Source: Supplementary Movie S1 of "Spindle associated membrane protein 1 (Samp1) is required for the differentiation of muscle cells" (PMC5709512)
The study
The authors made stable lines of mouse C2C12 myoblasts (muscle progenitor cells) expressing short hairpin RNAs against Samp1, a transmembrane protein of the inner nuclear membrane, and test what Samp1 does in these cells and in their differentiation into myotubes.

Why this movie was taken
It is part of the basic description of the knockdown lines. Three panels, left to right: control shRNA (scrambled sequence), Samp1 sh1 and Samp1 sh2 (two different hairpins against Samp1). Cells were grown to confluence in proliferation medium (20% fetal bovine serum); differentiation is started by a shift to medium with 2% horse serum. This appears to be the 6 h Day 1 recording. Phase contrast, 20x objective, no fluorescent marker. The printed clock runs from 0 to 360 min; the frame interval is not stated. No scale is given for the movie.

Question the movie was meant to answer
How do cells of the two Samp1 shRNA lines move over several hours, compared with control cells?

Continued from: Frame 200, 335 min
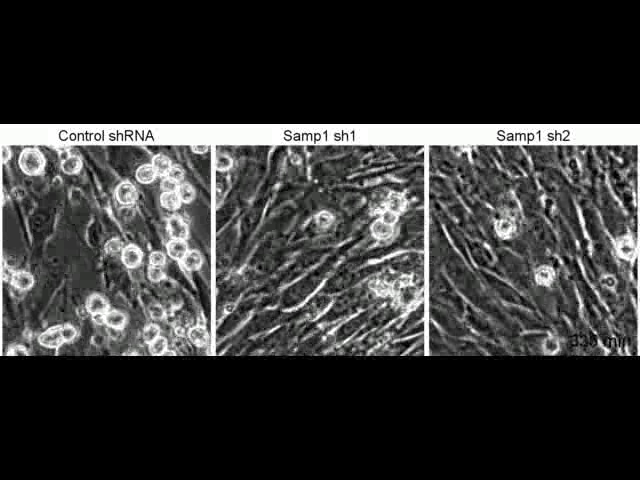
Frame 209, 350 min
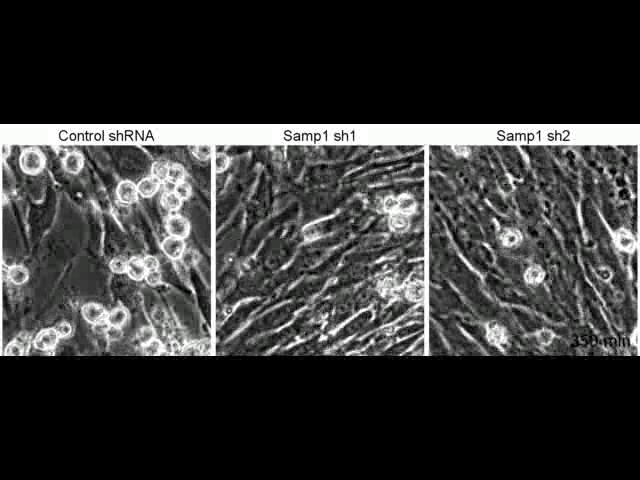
A second rounded sh1 myoblast rejoins the sheet, again showing that Samp1 depletion at this level does not prevent re-adhesion. This ball, separated from the loose cluster that formed near 300 min, still has a bright rim at 335 min, extends a short process along the local axis by 340, and is an open, leaf-shaped outline by 345. By 350 two parallel edges remain. Actin protrusion with new integrin adhesions probably pulls the cell along its neighbours, although two daughters flattening side by side could leave a similar outline.

An sh2 cell at the sheet's lower edge does the reverse. Its margins lift into two bright edges by 340, it is a compact ball by 345, and it turns ragged by 350. Contraction is probably outpacing adhesion release, but nothing separates mitotic rounding from injury.

Control balls drift together into a chain and a row without flattening, which fits loose cells collecting rather than dividing. Flat knockdown cells stay aligned, with no gain in speed over control.

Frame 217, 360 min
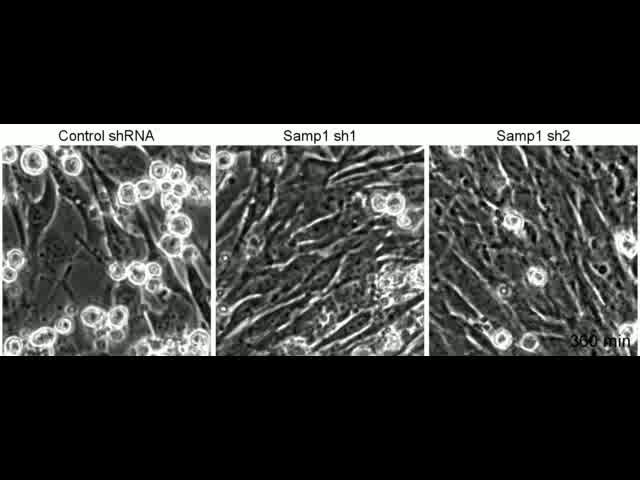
The sh1 myoblast that rejoined the sheet finishes flattening: its two parallel edges dim by 355 min and only thin edges along its neighbours' axis remain at 360, as new adhesions would produce. Nearby, the two loose sh1 bodies merge into a ragged mass by 355 that turns granular by 360, losing any clear round outline. This fits blebbing death, though crowding has misled me before. In sh2, the ragged body at the sheet's lower edge becomes a smooth, smaller ball by 355, beside a ring-shaped body that was already round; full detachment or mitosis could follow.

Control balls mostly persist without flattening. A ball at the field's edge shifts inward by 355 beside a second that had been half hidden there, so no division is needed.

After 6 h, control has the most loose cells, with broad, flat cells between them, perhaps spreading into vacated space, and has lost much of its shared axis. Knockdown cells still align, and both lines have divided and re-adhered. No clear myotube has formed. Flat patches of the two knockdown sheets now move about as far as control's, and one field per line cannot show an effect of Samp1 on speed.

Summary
C2C12 myoblasts crawl by actin protrusion, contraction and adhesion turnover. In a confluent sheet they slide past one another, mostly along a shared axis. At 0 min all three lines were dense, with ordered control cells and less uniform patches in both knockdowns. By 55 min sh1 cells had gathered into long curved bundles, which later broke up and realigned. Control and sh2 cells split at 100 min, sh1 at 125 min, and all three lines again by 165 min; control also divided at about 215 and 250 min. Most daughters that could be followed flattened within 5–15 min, so Samp1 depletion at this level prevented neither cytokinesis nor re-adhesion. From about 200 min control cells increasingly rounded up or collected as loose bodies. At least fifteen stood on the sheet at 245 min and more at 360 min, with broad, flat cells between them and much of the shared axis lost. Some probably died and others perhaps arrived by drift. Knockdown sheets also gained loose cells, later and fewer, while sh2 kept its alignment and sh1 became more aligned. No clear myotube formed.

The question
The movie answers in part. Adherent cells of all three lines move mainly by sliding within the sheet. Measured as the shift of flat patches relative to their surroundings, sh1 cells moved about 1.4–2.2 times as far as control per 5 min until about 205 min, then about as far. The sh2 cells never moved clearly farther than control and often less far. The two hairpins therefore do not agree, and the early sh1 speed cannot be assigned to Samp1 loss; local density and sheet order are other explanations. In the paper's other recording sh1 moved from about as far as control to somewhat farther, and sh2 less far. The fast displacements in control, as at 240–245 min, were mostly of loose bodies and should not count as migration. Crowding, hidden nuclei, missing scale and one field per line prevent cell-by-cell speeds. Tracking labelled nuclei in many fields would be needed.

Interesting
First, control cells detach or collect far more than knockdown cells after about 200 min; in the last hour refractile bodies cover about 17% of the control field, 6% of sh1 and 4% of sh2. Control cells may be shedding or dying as differentiation begins, with Samp1 loss weakening that response, but local density, line differences or drift could do the same. In the paper's other recording both control and sh1 gather loose bodies and sh2 few, which argues against a simple protective effect. I am sure of the difference in this field, not of its cause. Replicate fields with caspase-3, myogenin and Samp1-rescue tests would help.

Second, several divisions run along the local cell axis, including sh2 pairs at 100 and 295 min, but an sh1 pair at 125 min and a control pair at 250 min lie across it. Adhesion-based spindle orientation may survive Samp1 depletion, and misaligned pairs occur with and without it. Confidence is low to moderate, with few divisions. Labelled tubulin and chromatin, scored against cell axis and residual Samp1, would test it.

Third, an sh1 ball that can be followed for over an hour flattened into the sheet at 320–330 min without a visible division, and a second, round for about 45 min, did so at 340–360 min. Rounding may therefore be reversible detachment rather than death or mitosis. Confidence is moderate, because identity between steps is inferred and an unseen division is possible. Sparse membrane labelling with chromatin and death reporters would settle it.

